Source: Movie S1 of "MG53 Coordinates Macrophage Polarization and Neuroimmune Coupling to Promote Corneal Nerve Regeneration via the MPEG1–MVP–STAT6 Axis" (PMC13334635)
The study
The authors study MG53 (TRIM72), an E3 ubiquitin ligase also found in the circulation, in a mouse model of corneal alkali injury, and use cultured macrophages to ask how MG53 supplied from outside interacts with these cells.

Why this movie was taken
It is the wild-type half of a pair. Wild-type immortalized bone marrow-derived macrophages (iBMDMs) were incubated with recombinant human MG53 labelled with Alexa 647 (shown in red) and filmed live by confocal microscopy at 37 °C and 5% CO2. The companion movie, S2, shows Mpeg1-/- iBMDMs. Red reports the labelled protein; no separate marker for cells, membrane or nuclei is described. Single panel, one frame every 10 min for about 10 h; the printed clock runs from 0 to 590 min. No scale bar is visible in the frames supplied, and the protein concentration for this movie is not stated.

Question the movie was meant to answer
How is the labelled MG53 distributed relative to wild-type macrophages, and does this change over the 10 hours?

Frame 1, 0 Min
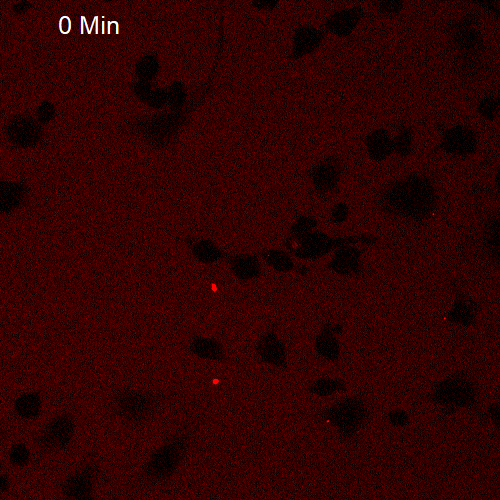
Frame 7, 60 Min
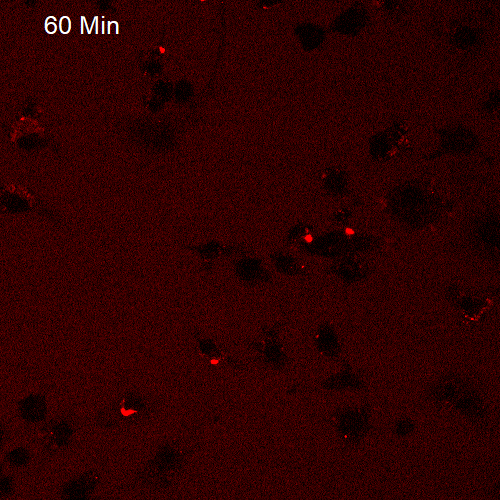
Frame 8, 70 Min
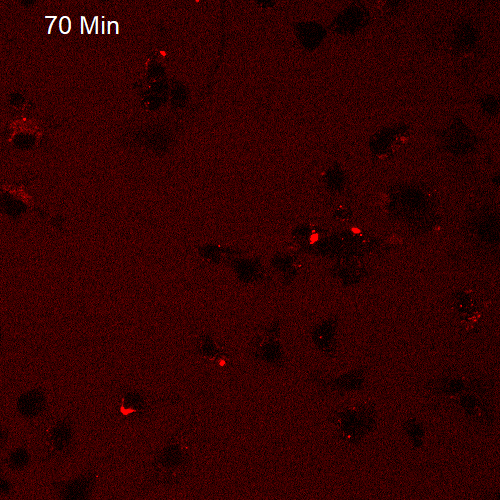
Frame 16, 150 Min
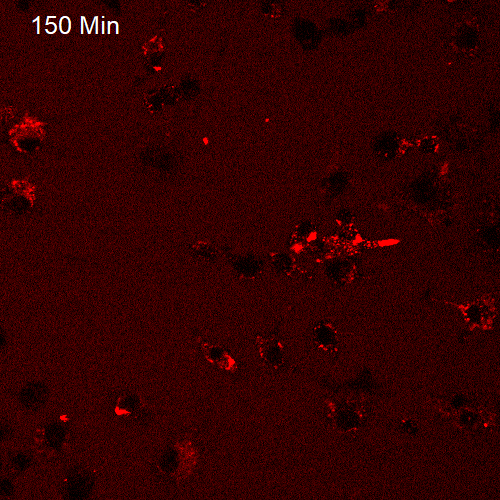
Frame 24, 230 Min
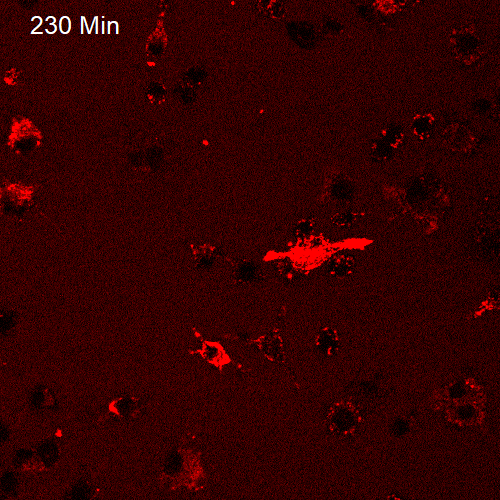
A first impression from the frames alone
The brightest macrophage appears to load MG53 at the end of an existing process before its body fills. Seen: at 0-50 min (frames 1-6) a dark, unlabelled process already extends from the large cluster cell. At 80 min a faint patch appears at its far end, joined to the body by a string of grains. By 110-160 min the far segment is an almost continuous rod while the body still holds separate grains, and the body becomes nearly solid only by 220-230 min. A second, more clumped centre grows at the opposite end before the two join. Established knowledge: macrophage endosomes usually travel inward and collect near the nucleus, and MG53 can bind phosphatidylserine. Inference: the first strong store is distal, so MG53 may be captured at a ruffling process tip, bind a phosphatidylserine-rich patch there, or be sent outward in vesicles. The smooth arms and granular body may be two different pools (surface-bound or diffuse versus vesicular). A thin arm packed with vesicles and a saturated display could look the same.

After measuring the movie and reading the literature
Labelled MG53 brightens one macrophage's far tip first
In the macrophage that ends up brightest, the added red protein becomes dense at the far end of an arm 40-80 minutes before the cell body, and one neighbour also lights up at its edges first, but five of the seven cells checked fill at or beside the body first and one optical slice with a clipped display cannot show that the tip is where the protein enters.

The tests that would show tip uptake (unclipped z-stacks, a membrane marker, a surface quench, a non-binding labelled protein) cannot be run on this movie. What can be tested is the order of brightness. Seven wild-type cells were compared: one fills tip-first with a lasting rod, a second lights up at its edges first, and five do not.

In the cell that ends up brightest, a patch near the far end of one arm is marginal at 70 min, clear at 80 min (38 units over local background) and strong at 90 min (83 units). The body is then still darker than the medium. Across 12 threshold settings the tip leads the body in 11, by 40-80 min, and the opposite end in 11, by 10-30 min; in the strictest the tip never qualifies. The two bright ends then join through the body.

The first reading needs trimming. The patch appears just beyond the visible dark arm, so filling of an existing tip is not shown. The tip leads in density but not clearly in amount; above its dark floor the body gained about three times what the tip held by 100 min. Before clipping, the tip's texture overlaps that of a granular cap in another cell, so two pools are not established.

The neighbour gives partial support. Faint smooth patches appear at its edges from 70 min while its centre stays dark, and later arms are brighter than the centre and mostly unclipped. But its patches come and go, its inner ring leads at 90 min and catches up after about 510 min: ruffles in passing, perhaps, rather than a store. The Mpeg1-/- movie shows no such arms, but its rounder, denser cells make it a poor control.

My best explanation, for these two cells only, is early local concentration at thin, motile ends, exaggerated because one slice samples a thin end fully while a thick body excludes medium (about 55%). Geometry with uniform uptake (28%), outward delivery or spread from captured aggregates (12%) and a separate object (5%) remain. Entry site, transport direction, receptor and phosphatidylserine are untested.

The passages read in the paper report only accumulation at 10 h, and Figure 7F shows only 0 and 10 h stills. The nearest work is live Alexa647-rhMG53 uptake in corneal fibroblasts, and macrophage pseudopod tips are known to ingest bacteria. What is left as new is a local order of brightness in two cells: a modest lead.

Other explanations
1. Slice geometry with surface binding or uptake uniform over the cell (about 28%). For: one plane, no membrane marker, thick dark body, the body's equal or greater total gain, transient patches in the neighbour. Against: the central tip grows in area and mean brightness from frame 10 to 16 (88 to 168 px, mean 163 to 207) while separated from the body by sparse grains.
2. Outward delivery in vesicles, or spread from captured aggregates (about 12%). For: two bright clumps reach the cluster at frames 4-5, one moves from x~340 to x~374 by frame 12, and a grain string links it to the patch at frame 9. Against: a marginal patch at frame 8 before the string; no clump seen beside the neighbour's patches; the rod's near edge moves inward. Ten-minute frames cannot track grains.
3. The rod is a captured aggregate or another thin cell (about 5%). Against: it starts faint and diffuse, unlike clumps that arrive saturated, and later moves with the cell. The cells overlap, so which cell owns the body is inferred.
4. Two distinct pools: not established; unclipped tip texture overlaps another cell's granular cap. The neighbour's arms are somewhat smoother (CV mostly 0.10-0.12, one 0.16; noise 0.05-0.07).
5. Phosphatidylserine-rich tip: no marker, untested.

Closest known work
Nearest by probe: PMC6382791 (opened), live imaging of Alexa647-rhMG53 in corneal fibroblasts, entry at about 30 min, labelled BSA excluded. Same label and method; other cell type, whole-cell intensity, no tip-first order in the passages read.
Nearest by geometry: PMC12402336 (opened), macrophage dendrite-like pseudopods with enlarged tips that take up bacteria and move them to the body. Particles in infection, not soluble protein.
PMC11850094 (opened): rhMG53 enters endothelial cells by caveolae- and clathrin-dependent endocytosis, reaches endosomes and lysosomes. PMC8335693 (opened): cholesterol-dependent uptake from 15 min. Neither addresses arm tips in the passages read.
Abstract openings only: PMC8355319, PMC11507850 (ruffles and macropinosomes); PMC7614779 (perforin-2/Mpeg1 endocytic escape).
LEFT AS NEW: only the local order of MG53 brightness, tip before body in one macrophage and edges before centre in a second.

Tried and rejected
Generality: 5 of 7 cells do not load periphery-first. The neighbour as a second lasting tip store: its patches are transient, its inner ring leads at frame 10. My earlier lead of 60-100 min: narrowed to 40-80 min by the threshold sweep. Tip holds most signal: depends on the baseline. Smoothness as proof of two pools: fails. Global focus shift: excluded. Repeated frames: none in sampled pairs. S2 as a clean negative: shape and density differ. The radial profile in a check is contaminated by the bright cell in several frames and was replaced by the masked rings of; the first sequence plot used wrong rows.

